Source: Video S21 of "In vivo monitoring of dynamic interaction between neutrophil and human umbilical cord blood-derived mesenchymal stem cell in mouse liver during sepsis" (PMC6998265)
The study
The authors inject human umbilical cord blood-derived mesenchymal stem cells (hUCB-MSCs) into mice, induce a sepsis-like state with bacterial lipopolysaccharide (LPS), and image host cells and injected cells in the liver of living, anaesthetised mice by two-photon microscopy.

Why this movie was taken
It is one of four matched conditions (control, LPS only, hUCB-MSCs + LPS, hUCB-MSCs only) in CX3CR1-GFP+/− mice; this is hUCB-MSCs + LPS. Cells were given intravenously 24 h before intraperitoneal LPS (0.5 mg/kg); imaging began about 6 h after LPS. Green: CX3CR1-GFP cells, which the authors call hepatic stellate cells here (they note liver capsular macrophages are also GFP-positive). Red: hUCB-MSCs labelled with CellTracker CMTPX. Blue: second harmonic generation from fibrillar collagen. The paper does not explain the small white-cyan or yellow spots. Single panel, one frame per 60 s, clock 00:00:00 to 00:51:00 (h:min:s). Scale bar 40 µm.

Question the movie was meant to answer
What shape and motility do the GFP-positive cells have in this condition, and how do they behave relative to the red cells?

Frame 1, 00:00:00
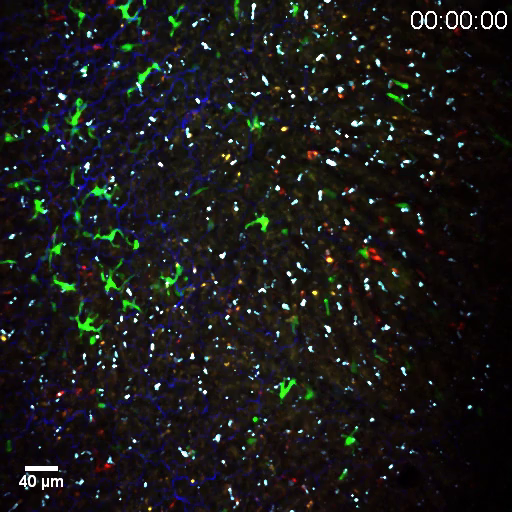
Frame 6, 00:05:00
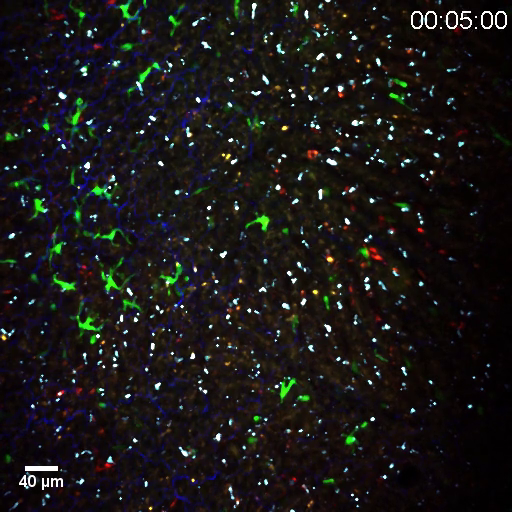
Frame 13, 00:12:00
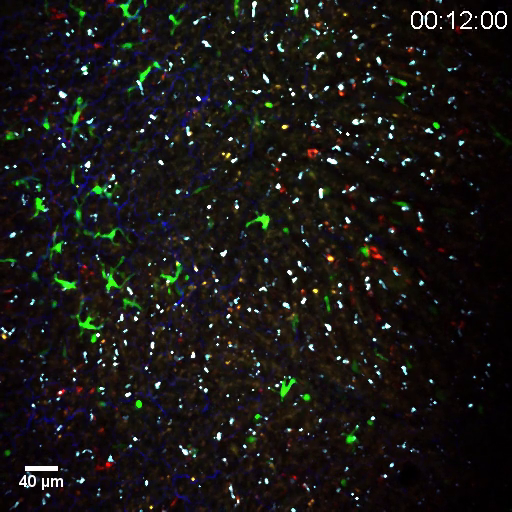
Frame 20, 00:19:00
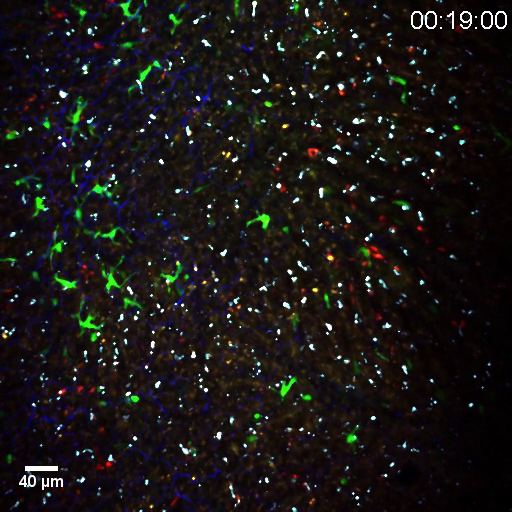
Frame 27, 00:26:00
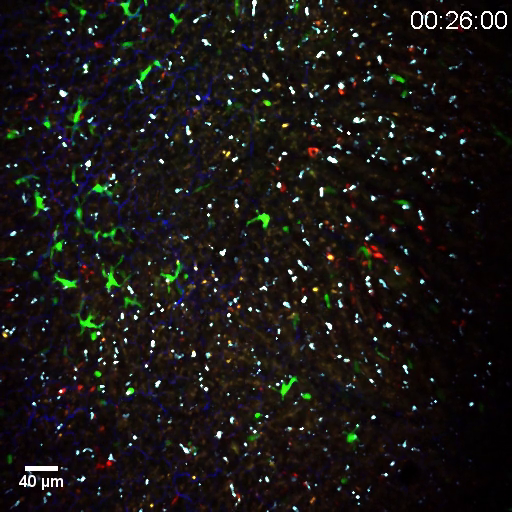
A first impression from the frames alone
The unexplained multichannel spots may mark a cell population separate from the GFP-positive cells. Seen: hundreds of small multichannel spots are spread through the tissue, hold their places for 51 min, and mostly lie outside the branched GFP-positive bodies, although a few touch them. Established: vitamin A droplets of stellate cells and lipofuscin granules near bile canaliculi can both be autofluorescent under two-photon excitation. Inference: if the spots are retinoid droplets, their general absence from GFP-positive bodies would argue against these cells being quiescent stellate cells and favour capsular macrophages. If they are lipofuscin, they would instead map hepatocyte canaliculi.

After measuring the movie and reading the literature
Glowing liver specks probably natural, not cell markers
Hundreds of small bright specks in the living mouse liver are most likely the tissue's own glow, and although nearly all (498 of 507) lie outside the branched green cells, chance alone predicts that because the green cells cover about 1% of the picture, so the specks do not tell us what kind of cell the green ones are.

The decisive tests (spectra, UV fading, unlabelled liver, desmin and F4/80 staining, 3D stacks) cannot be run on these files. The one that can, overlap against chance, went against the proposed inference.

In livers of CX3CR1-GFP mice, branched green cells share the tissue with hundreds of tiny bright specks that the authors do not explain. The first reader suggested that the specks' general absence from the green cells might show that these are not vitamin A-storing stellate cells.

The specks are real. The main movie has 507; 75% of first-frame specks are matched in the last frame, against 4.5% by chance. They carry blue and green signal, with more red in the dyed-cell movie. They occur in all four other CX3CR1-GFP movies opened, including the control without injected cells or LPS (240 specks). Injected cells and sepsis are therefore not needed to make them; endogenous autofluorescence is the natural inference.

The spatial argument is weak. In the main movie 498 of 507 specks lie outside green bodies, but those bodies cover 0.9% of the field. Local shifting predicts 4.5 inside; I counted 9. Significant avoidance appears in 0 of 5 movies, although with 2-6 expected the power is low; the two LPS movies lean towards excess. Test specks pasted into green bodies were recovered 90% of the time in main, but only 68% in LPS-only. Seven of 25 green objects hold a speck, 4.1 expected; in the capsular macrophage movie 4 of 56, 5.2 expected. Specks are commoner within 4 px of green bodies (27 against 14.1), as they are around capsular macrophages (27 against 18.0).

What remains is a count: in this projection most specks are not in visible green cells. What they are in is untested. Strong blue favours retinoid; multichannel signal, little fading and 880-900 nm excitation favour lipofuscin-like granules. A test of position along sinusoids failed its compression control.

The source paper shows the specks in all six panels of Fig. S3 and in Fig. 5, with no comment in the passages I read. The nearest known work used vitamin A spots to gauge stellate cells in living mouse liver (PMC3932198). Lipofuscin and vitamin A as liver autofluorescence, subcapsular CX3CR1-GFP cells as macrophages and retinoid-poor stellate cells are also in print.

Verdict: observation confirmed; the cell-identity inference cannot be decided here. Doubt about calling these cells stellate is reasonable, but rests on published macrophage work, not on the specks.

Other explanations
(1) Retinoid droplets of GFP-negative stellate cells, about 0.4. For: strong blue signal (retinoid read at 450-460 nm in PMC3932198 and PMC3174979); small clusters (pair density 1.4-1.7 times random at 4-8 px). Against: 880-900 nm excitation, long for retinoid (established knowledge, untested here); strong green signal; no rapid fading. (2) Lipofuscin or lysosomal granules of hepatocytes or Kupffer cells, about 0.4. For: signal in all channels, little fading. Against: strong blue share; no canalicular or cell marker; few yellow spots. Position along sinusoids could not decide (control failed). (3) Debris of CMTPX-labelled cells, below 0.03 for the multichannel spots: present in movies without injected cells. (4) SHG/collagen alone, below 0.05: fibre-like signals rejected, spots strong in green. (5) Compression or detector artefact, below 0.02: they persist and follow tissue drift. (6) GFP cells are macrophages rather than stellate cells, about 0.7, but from literature, not from spots: the capsular macrophage movie has 4 of 56 objects with a spot (null 5.2), main 7 of 25 (null 4.1), both near chance; the raw fraction is higher in the authors' stellate-cell movie, which, if anything, leans against calling the two alike.

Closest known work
Nearest: PMC3932198 (opened): intravital mouse liver, autofluorescent vitamin A spots used as an indirect measure of stellate cells; same idea, but one-channel 366/450 nm and no CX3CR1-GFP. What is left as new is only the count of multichannel spots against CX3CR1-GFP bodies, and that count is near chance. Others opened: PMC11999924, lipofuscin, vitamin A and lipid droplets as liver autofluorescence, fixed sections. PMC3174979, vitamin A stellate cells sorted at 460 nm, and a retinoid-poor, activated-like population, so few droplets does not exclude stellate identity. PMC7527534, review: CX3CR1-GFP cells below the capsule are capsular macrophages with sampling behaviour. PMC8927419, no CX3CR1-positive cells seen in normal mouse liver sections. PMC10945343, intravital CX3CR1-GFP liver in fibrosis, GFP cells treated as distinct from stellate cells. PMC7797696, no relevant passage.

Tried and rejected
Single-frame overlap agreed in direction for main (frame 1: 15 inside vs 8.1, p 0.018; middle 8 vs 4.8; last 10 vs 4.9) but frames are not independent and image registration failed for S20 (persistence 0.05), so I re-registered on spots and used one median image per movie; this drops moving GFP cells. Sinusoid-lane test: cyan spots had darker surrounds in S19, S20 and S18, brighter in main; yellow spots brighter in S19; but pasting spots at random and re-encoding darkened surrounds even more, so it was dropped. Edge excess (main 27 vs 14.1) not read as association: the capsular macrophage movie shows it (27 vs 18.0, p 0.012), S20 and S18 do not (12 vs 9.3; 9 vs 7.2), and halo, collagen or projection could produce it. Fading: S19 spots lost about 10% green and 13% blue, S20 and S18 2-5% at most, main none; not diagnostic. Many tests were run without correction, so p near 0.05 is not counted.

